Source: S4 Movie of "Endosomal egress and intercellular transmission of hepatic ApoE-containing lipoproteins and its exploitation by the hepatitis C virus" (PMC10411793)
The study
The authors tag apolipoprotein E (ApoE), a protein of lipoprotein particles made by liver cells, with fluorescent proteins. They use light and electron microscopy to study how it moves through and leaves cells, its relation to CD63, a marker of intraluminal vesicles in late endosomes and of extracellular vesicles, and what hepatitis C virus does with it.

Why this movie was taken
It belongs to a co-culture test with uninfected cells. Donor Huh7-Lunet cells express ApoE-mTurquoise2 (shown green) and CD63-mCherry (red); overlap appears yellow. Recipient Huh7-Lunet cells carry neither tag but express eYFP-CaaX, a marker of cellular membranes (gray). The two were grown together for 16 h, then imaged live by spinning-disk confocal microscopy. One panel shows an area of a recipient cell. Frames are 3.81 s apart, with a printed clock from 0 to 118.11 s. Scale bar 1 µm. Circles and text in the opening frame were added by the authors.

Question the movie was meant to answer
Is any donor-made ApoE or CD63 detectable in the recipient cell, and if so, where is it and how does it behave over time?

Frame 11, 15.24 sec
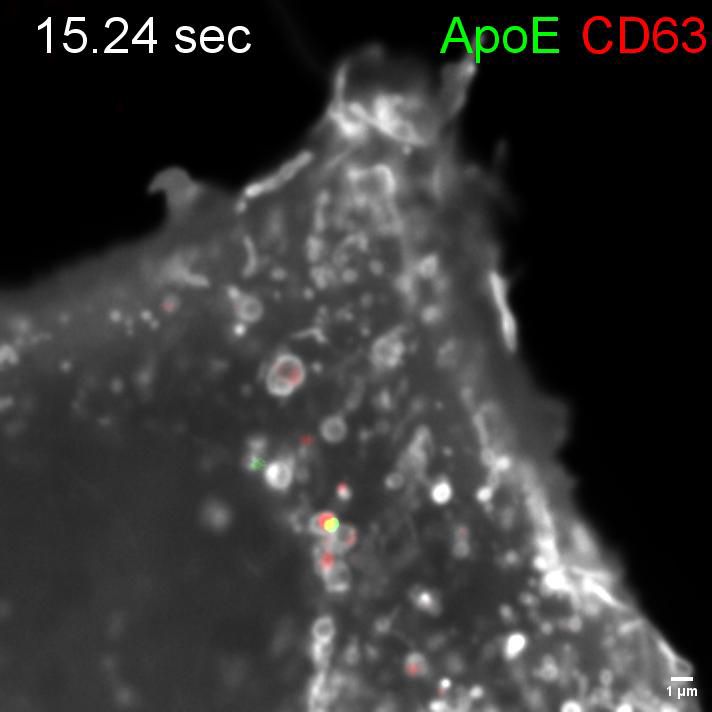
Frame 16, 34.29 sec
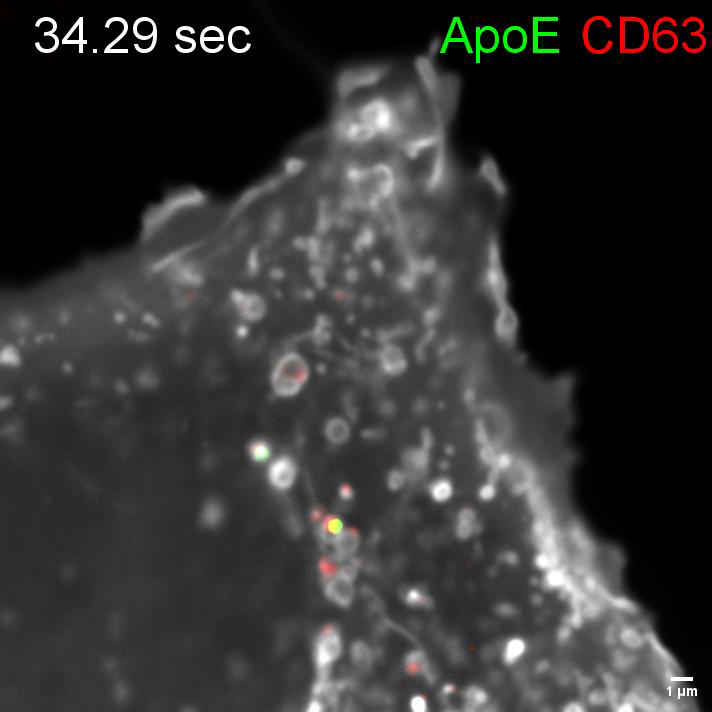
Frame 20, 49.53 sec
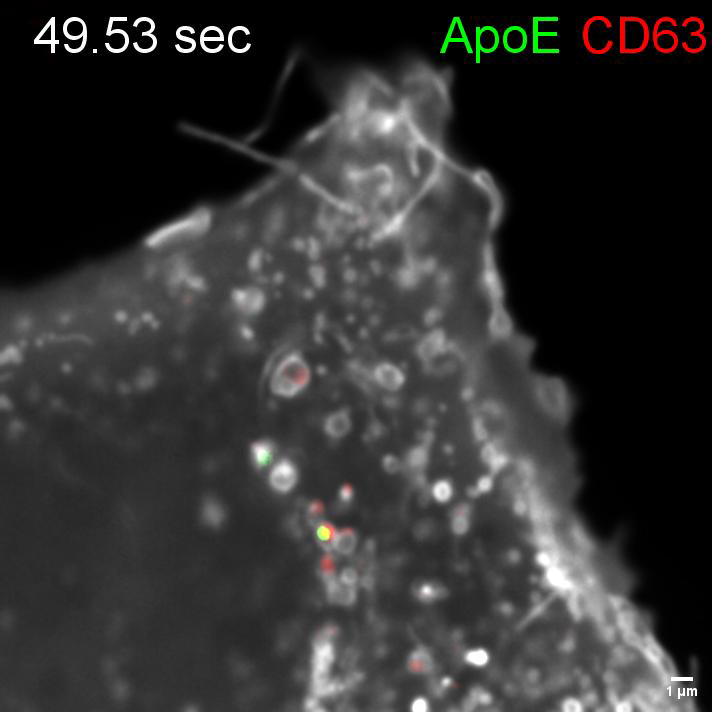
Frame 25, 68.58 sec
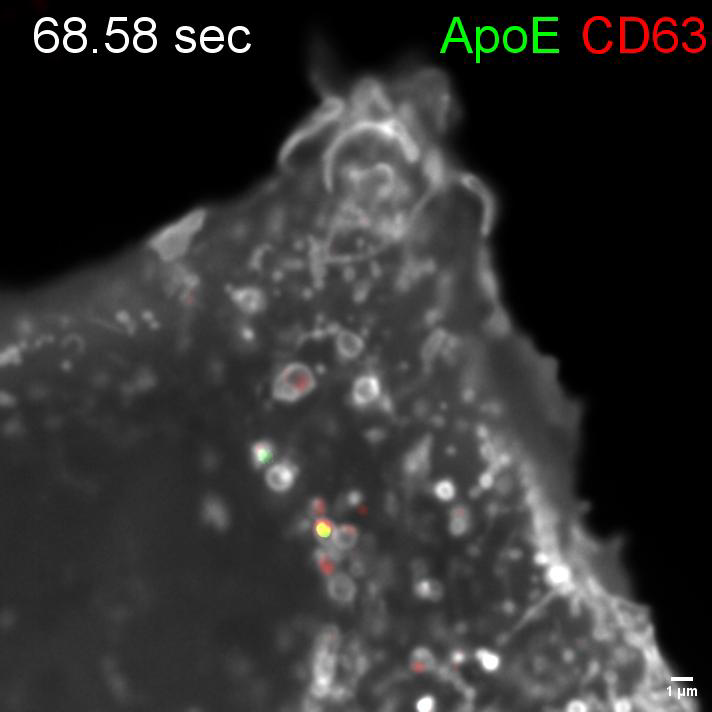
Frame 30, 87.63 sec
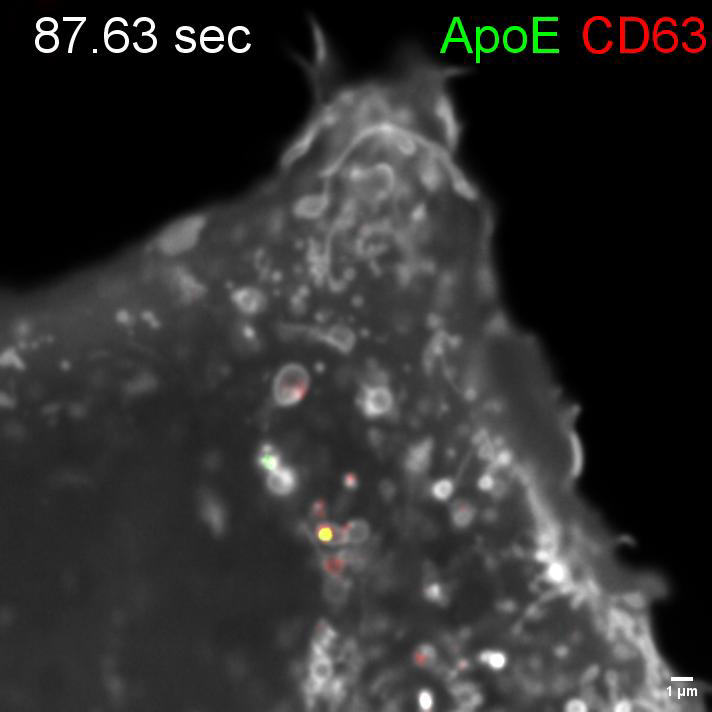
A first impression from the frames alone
ApoE and CD63 alternate between lasting side-by-side arrangements and sudden coincidence, without parting. Seen: CD63 lies beside ApoE for several frames at a time (for example frames 21-24, 26-29 and 33-36), then coincides with it within a frame or two (frames 13, 25, 30, 38). It sits on the opposite side in frames 14-15. An internal control argues against a pure registration error: in frames 13 and 30, when ApoE and CD63 coincide, CD63 still caps the tip-facing side of the small nearby vesicle. Inference: this looks less like free jostling than like a linked pair that turns and overlaps when its axis points along the optical axis. An ApoE particle attached to a CD63 vesicle, or two touching endosomes, could do this. The usual tip-ward preference still leaves room for a constant offset added to real movement.

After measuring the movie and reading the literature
ApoE and CD63 shift within one transferred endosome
In the one receiving-cell endosome that could be followed, two transferred proteins really do move relative to each other without parting, but part of their steady side-by-side look may be a colour misalignment, and the movie cannot tell a rotating linked pair from loose movement.

What the movie cannot settle comes first. There is no bead calibration and no simultaneous exposure, my in-movie check of the colour offset failed when repeated away from the cluster (19 of 32 frames, 12 at the search limit), and the test between a rotating pair and loose scatter is undecided once correlated frames are thinned. All claims about S4 rest on one pair in one cell.

In this receiving cell, one endosome carries donor ApoE and donor CD63. The first reader's description holds. CD63 lies towards the cell tip in 28 of 32 frames, nearly coincides with ApoE in five (8, 13, 18, 30, 38), and changes side in 14, 15 and 32. The separation varies by 110 x 136 nm around a mean of 128 nm, against about 26 nm of simulated error. The arrangement is remembered for about two frames, not longer.

Is the 'lasting' side-by-side state real? In donor-cell movie S1, 28 of 28 tracked pairs show CD63 displaced the same way, by about 143 nm at the median, and S2 is similar. A channel offset of that size would explain the average S4 arrangement, and the side-by-side frames would then be the true overlap. The direction differs between movies, so this is inference.

Is the movement ordinary? Partly. Donor pairs also jitter, more when they move more (rho 0.68 over 28 tracks), and less in the one colchicine-treated cell. Channels were taken sequentially. But the S4 pair jitters more than any of 28 donor tracks, including 15 with similar step size (124 against at most 96 nm), and a simple delay removes little of it. Real relative movement is therefore likely; a membrane ring of about 1 µm around or beside the spots gives it room.

A linked pair turning end-on is possible but has no positive support. Using all frames it fits worse than scatter, but that depends on frames 14-15, and one thinned set favours it. The paper's own micrographs show particles of about 20 nm attached to vesicles of roughly 100 nm, too small for 200-400 nm unless much of that is offset.

The paper shows both arrangements as stills and counts double-positive foci; motility is plotted in Fig 3, separation nowhere in the figures opened. What remains new is one separation time course. It would bear on a reviewer's concern that ApoE and CD63 meet only in the recipient, if bead-corrected two-camera imaging of many endosomes confirmed it.

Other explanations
A. Rigid linked pair that rotates and overlaps end-on (about 15%). For: never parts in 32 of 32 frames, short persistence, side changes. Against: using all 32 frames as independent, a fixed-length isotropic rotor with free offset fits worse than scatter (AIC difference 16, 13, 9, 3 for error 30, 37, 50, 80 nm). Without frames 14-15 it shrinks to 8, 5, 1.5, 0; in three thinned sets of 10-11 frames it is +3.5, -5.2 (favours rotor) and +1.4 at 30 nm. Separation does not correlate with green area or red width (rho -0.12, -0.07). The lipoprotein-like particles attached to vesicles in Fig 8C are about 20 nm on vesicles of roughly 100 nm, too small for centre separations of 200-400 nm unless the offset supplies most of it; this is an inference from another preparation.
B. Loose contents in one lumen, or touching endosomes, with no channel offset (about 15%). For: weak in-movie evidence for the offset. Against: 28 of 32 vectors point the same way.
C. Exposure delay alone (about 8%). For: sequential imaging; residual size correlates with the preceding ApoE step (rho 0.39, p=0.03). Against: the lag fit and the step-matched S1 tracks.
D. Constant registration error alone (under 2%): the fluctuation is 4-5 times the measuring error.

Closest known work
PMC10411793 (opened; the source, nearest): the same double-positive object, shown as stills and counted. What is left as new: the time course of its separation vector in one recipient endosome.
PMC3759922 (opened): dual-colour tracking of polyplexes and endosomes, judging interaction by correlated motion; different cargo.
PMC5638882 (opened): rotation of endocytosed gold nanorods measured with an orientation probe; different cargo, and direct evidence of the type lacking here.
Abstract or opening only: PMC5954143 (chromatic shift correction), PMC8289845 (live CD63/CD9), PMC4253088 (CD63 and intraluminal vesicles), PMC13171887 (CD63 vesicles in recipient cells). None of those openings mentions an ApoE-CD63 separation vector.

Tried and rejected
Linear lag both ways: small gain, and a backward gain also arises from ApoE jitter. Regression on steps: same ambiguity. Spot size as tilt proxy: none. Neighbouring CD63 blob as shared-motion reference: y correlation 0.35, falling to 0.02 without frames 14-15, so those two frames may partly reflect local motion. Control-vesicle vector against main vector: r about 0. Field shift of CD63 or ApoE against gray: unreliable. Ring centre: compression marks around the clipped green disc prevent it. Donor foci in Fig 4D: mixed by eye. My first statement that the rotor is clearly worse was withdrawn after thinning; the AIC values printed in a check contain a subtraction slip and a check replaces them.

